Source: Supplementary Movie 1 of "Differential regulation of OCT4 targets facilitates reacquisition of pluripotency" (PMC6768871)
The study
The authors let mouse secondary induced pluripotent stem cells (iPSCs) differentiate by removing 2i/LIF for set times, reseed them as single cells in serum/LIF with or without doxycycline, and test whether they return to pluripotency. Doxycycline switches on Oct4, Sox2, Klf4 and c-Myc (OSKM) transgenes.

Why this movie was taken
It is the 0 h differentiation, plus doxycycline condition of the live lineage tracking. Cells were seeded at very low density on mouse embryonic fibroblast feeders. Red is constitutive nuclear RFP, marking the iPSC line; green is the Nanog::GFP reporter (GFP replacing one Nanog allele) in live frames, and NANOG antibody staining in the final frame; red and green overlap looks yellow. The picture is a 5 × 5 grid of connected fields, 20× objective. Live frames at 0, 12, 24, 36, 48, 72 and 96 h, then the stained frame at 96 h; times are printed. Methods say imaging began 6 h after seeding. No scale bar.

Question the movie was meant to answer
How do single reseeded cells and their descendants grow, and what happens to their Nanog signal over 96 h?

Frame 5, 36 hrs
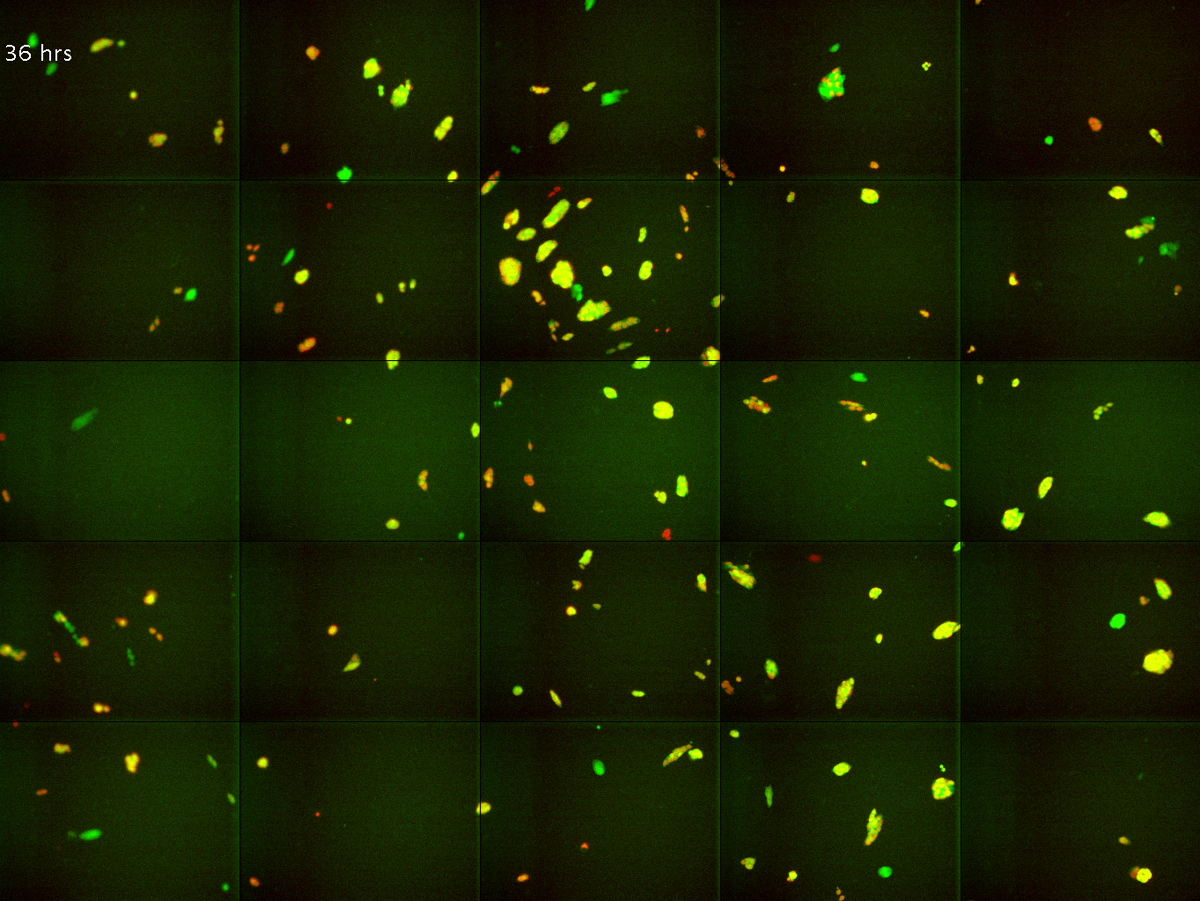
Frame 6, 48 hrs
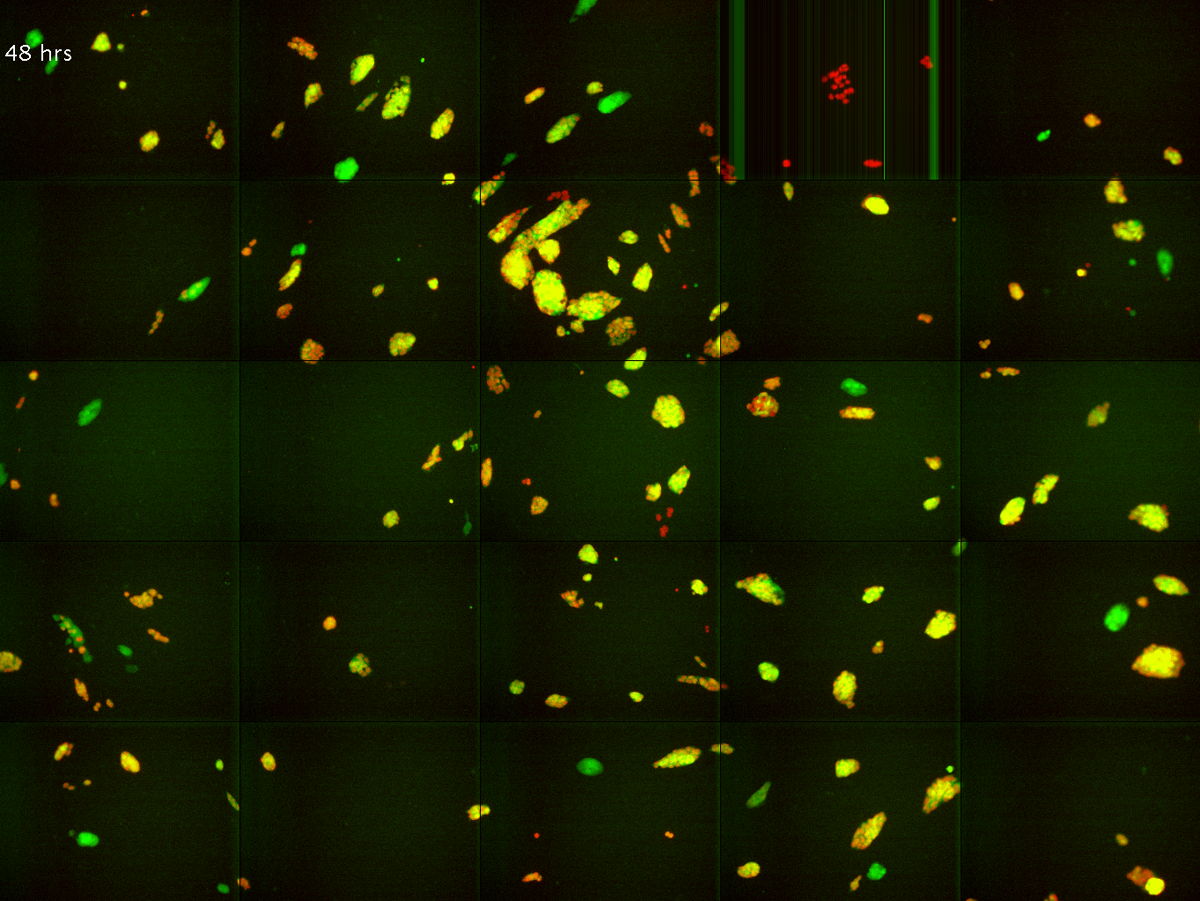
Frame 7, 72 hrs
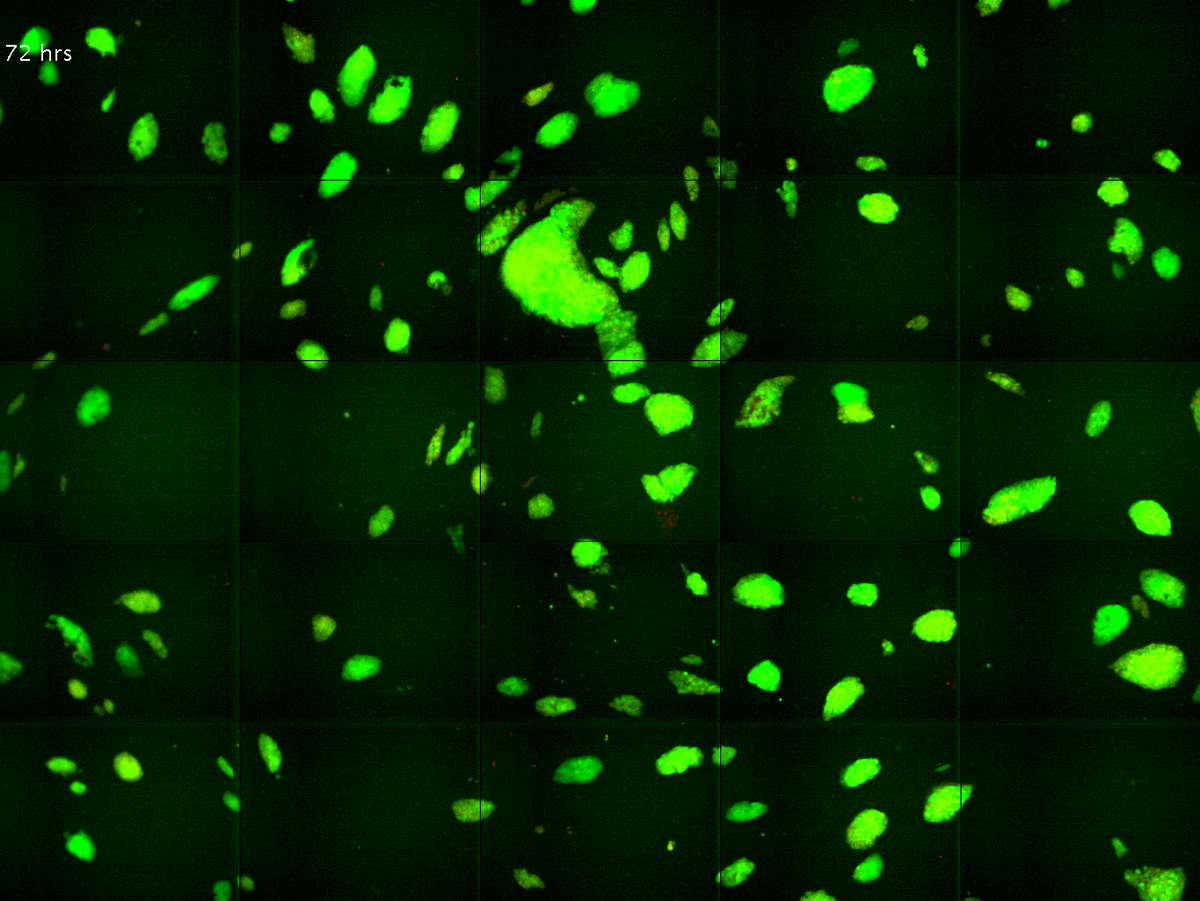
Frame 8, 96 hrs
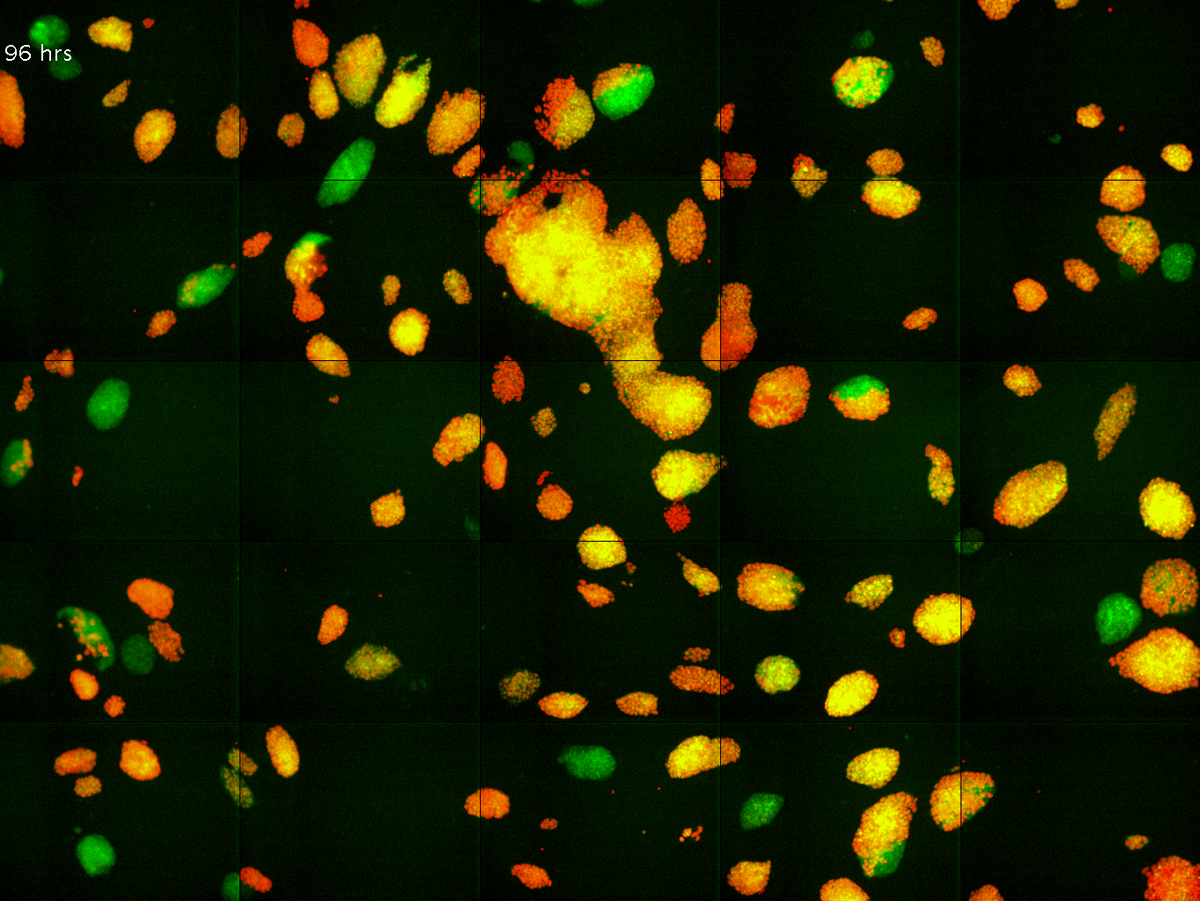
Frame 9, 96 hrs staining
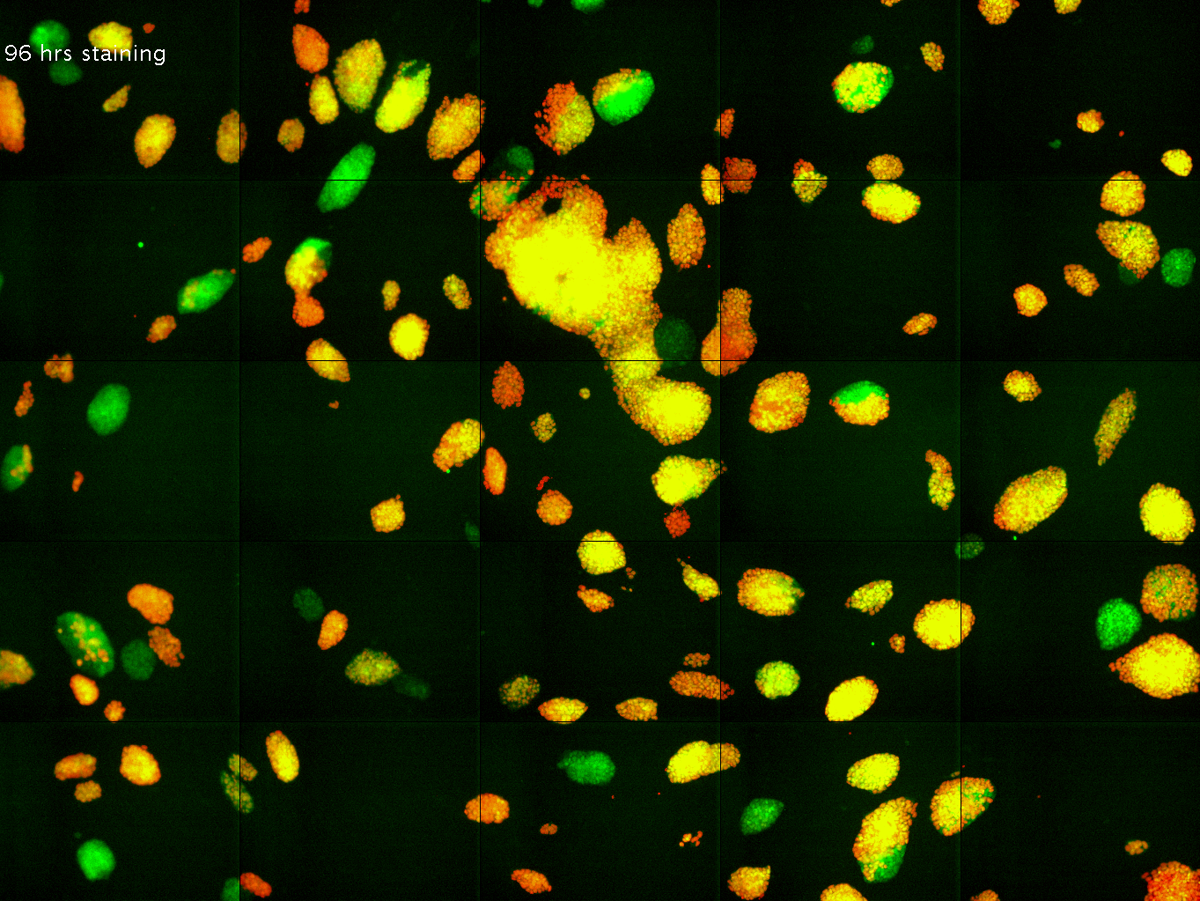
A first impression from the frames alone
Colonies with little or no reporter signal become evident only after NANOG staining. Seen: the 96 h live frame has no clear RFP or GFP at these sites, but the stained frame shows compact, grainy, colony-shaped signal, dimmer than in reporter-positive colonies. Residual GFP cannot easily explain signal where no live GFP was evident, so these sites are the most direct evidence for an antibody contribution. Inference: the cells may be iPSCs that silenced RFP and either lost or silenced the Nanog::GFP allele while the other Nanog allele stays active. Loss of heterozygosity, allele-restricted expression and a contaminating unlabelled pluripotent line are alternatives. RFP-based tracking and colony counts would miss such clones.

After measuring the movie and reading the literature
Stem-cell colonies invisible until stained for NANOG
Two compact colonies in a field of roughly one hundred showed no clear red line marker or green Nanog reporter while alive but lit up after NANOG antibody staining, so a count based on the red marker would miss them; why they lack both labels is untested.

First, what is missing: there is no secondary-only well, DNA or OCT4 stain, genotype or raw live image, and I found no ancestor for the two key colonies. What follows establishes an appearance, not its cause.

The cells carry constitutive nuclear RFP and GFP in place of one Nanog allele. Does NANOG staining reveal colonies that neither label showed? At 2 of 5 candidate sites in Movie 1, yes. Beside the bridge, green over a local reference goes from 0.0 to +47, and at lower left from -4 to +41, with almost no red. Empty discs vary by under 1 grey level SD. Frames register within a few pixels and background barely changes. Small residuals just above the empty-disc maxima (live green +2.2 at B by ring, red +1 at A) probably reflect neighbouring glare, but strict zero cannot be claimed. One further site had weak live GFP; two on the right fail.

These are not weak stainers. In 59 unsaturated GFP+ objects, staining adds about 20 levels (90th percentile 29.5). A gains 25-47 depending on background, B 41-45. They look dim because no GFP lies underneath.

No other movie shows the strict pattern. A looser one occurs in 2 of 5: three colonies in Movie 2, all with faint reporters at 48 h, and at least one in Movie 3, where the green floor is clipped. Movie 2 had no doxycycline, so OSKM is not needed for that looser class. Movie 4 is undecidable; Movies 5-6 show none but contain few compact colonies.

I favour reporter-line cells with silent, very dim or lost labels and an active second Nanog allele, about 50%, because intermediates exist. Two measurements speak against it: none of 92 RFP+ objects was GFP-null, so GFP loss was not seen alone, and B's high gain would suit two intact Nanog alleles. An unlabelled pluripotent contaminant is therefore a serious rival, about 27%. Trapped antibody, hidden reporter and a settled clump share the rest.

The paper defines GFP-/antibody+ lineages, illustrates an RFP+ colony and plots the class at 48 and 72 h + dox, not visibly at 0 h. It segments by RFP. Reviewers questioned whole-colony discordance. Fig. 1 was not opened as an image. The nearest opened paper, PMC5479053, reports that 23% of the highest-NANOG cells were GFP-low in a similar knock-in.

What is left as new is small: two nearly label-free, antibody-positive colonies at 0 h, in a field of about 100 objects, that RFP-based counting would miss. They would hardly change the paper's fractions.

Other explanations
1. Unlabelled contaminating pluripotent cells, about 27%. For: A and B lack both labels; 0 of 92 RFP+ objects were GFP-null; B's above-average gain suits two Nanog alleles; the lab also used wild-type V6.5 (Supp. Fig. 1h). Against: intermediate colonies with faint reporters (C; Movie 2 a-c). Not excluded for A and B.
2. Non-specific or trapped antibody in an unlabelled clump, about 10%. For: no secondary-only control seen; debris-like objects light up in Movies 4 and 6. Against: compact grainy colony shape; gain in or above the range of GFP+ colonies; empty reverse search in Movies 1-3. Nuclear location untested.
3. Reporter present but hidden by 8-bit scaling, background subtraction or focus, about 7%. True for C and Movie 2 a-c; for A and B, red near floor (median 2) could hide very dim RFP.
4. Clump settled during staining, about 6%. For: no ancestor. Against, weakly: the bridge edge beside A is slightly indented and unchanged to within 1 px before and after staining.
5. Splicing or misregistration: not supported.
LOH, silencing and allele-restricted expression are sub-cases of the leading explanation and cannot be separated here.

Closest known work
Nearest, opened: PMC5479053, a heterozygous Nanog-to-GFP knock-in; in serum/LIF 23% of the highest fifth of NANOG cells were GFP-low. Same allele design and mismatch; cell-level, without a second constitutive marker or lineage movie.
PMC6768871 (source, opened): GFP-/NANOG+ whole colonies; illustrated as RFP+, and plotted at 48-72 h, not 0 h.
PMC3602340 (opened): TNG-A has more GFP+ than NANOG+ cells, ascribed to GFP perdurance; opposite direction.
Abstracts only, not opened: PMC1621078 (allele loss in ES cells), PMC5554207 (transgene silencing in pluripotent cells), PMC3708867 (model of allelic Nanog expression).
Left as new: two nearly label-free, antibody-positive colonies at 0 h, outside RFP-based counting.

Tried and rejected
Rejected: splice and misregistration (3-5 px per tile); large display change (17.1 and 18.6); noise (300 empty discs). Sites D and E rejected. Movie 4 discarded because its reverse control was as large as the signal. Automatic detector not used for counts: it missed A and split or rimmed colonies elsewhere. Ring background at A rejected as glare-contaminated, but its smaller rise (24.9) is reported. Ancestors of A and B were sought in 24-72 h crops and not found. No test of RFP/GFP co-loss: only two colonies and merged segmentation. Earlier estimate of 60% for reporter-line origin lowered to 50% because 0 of 92 RFP+ objects were GFP-null and B's gain exceeded the 90th percentile.

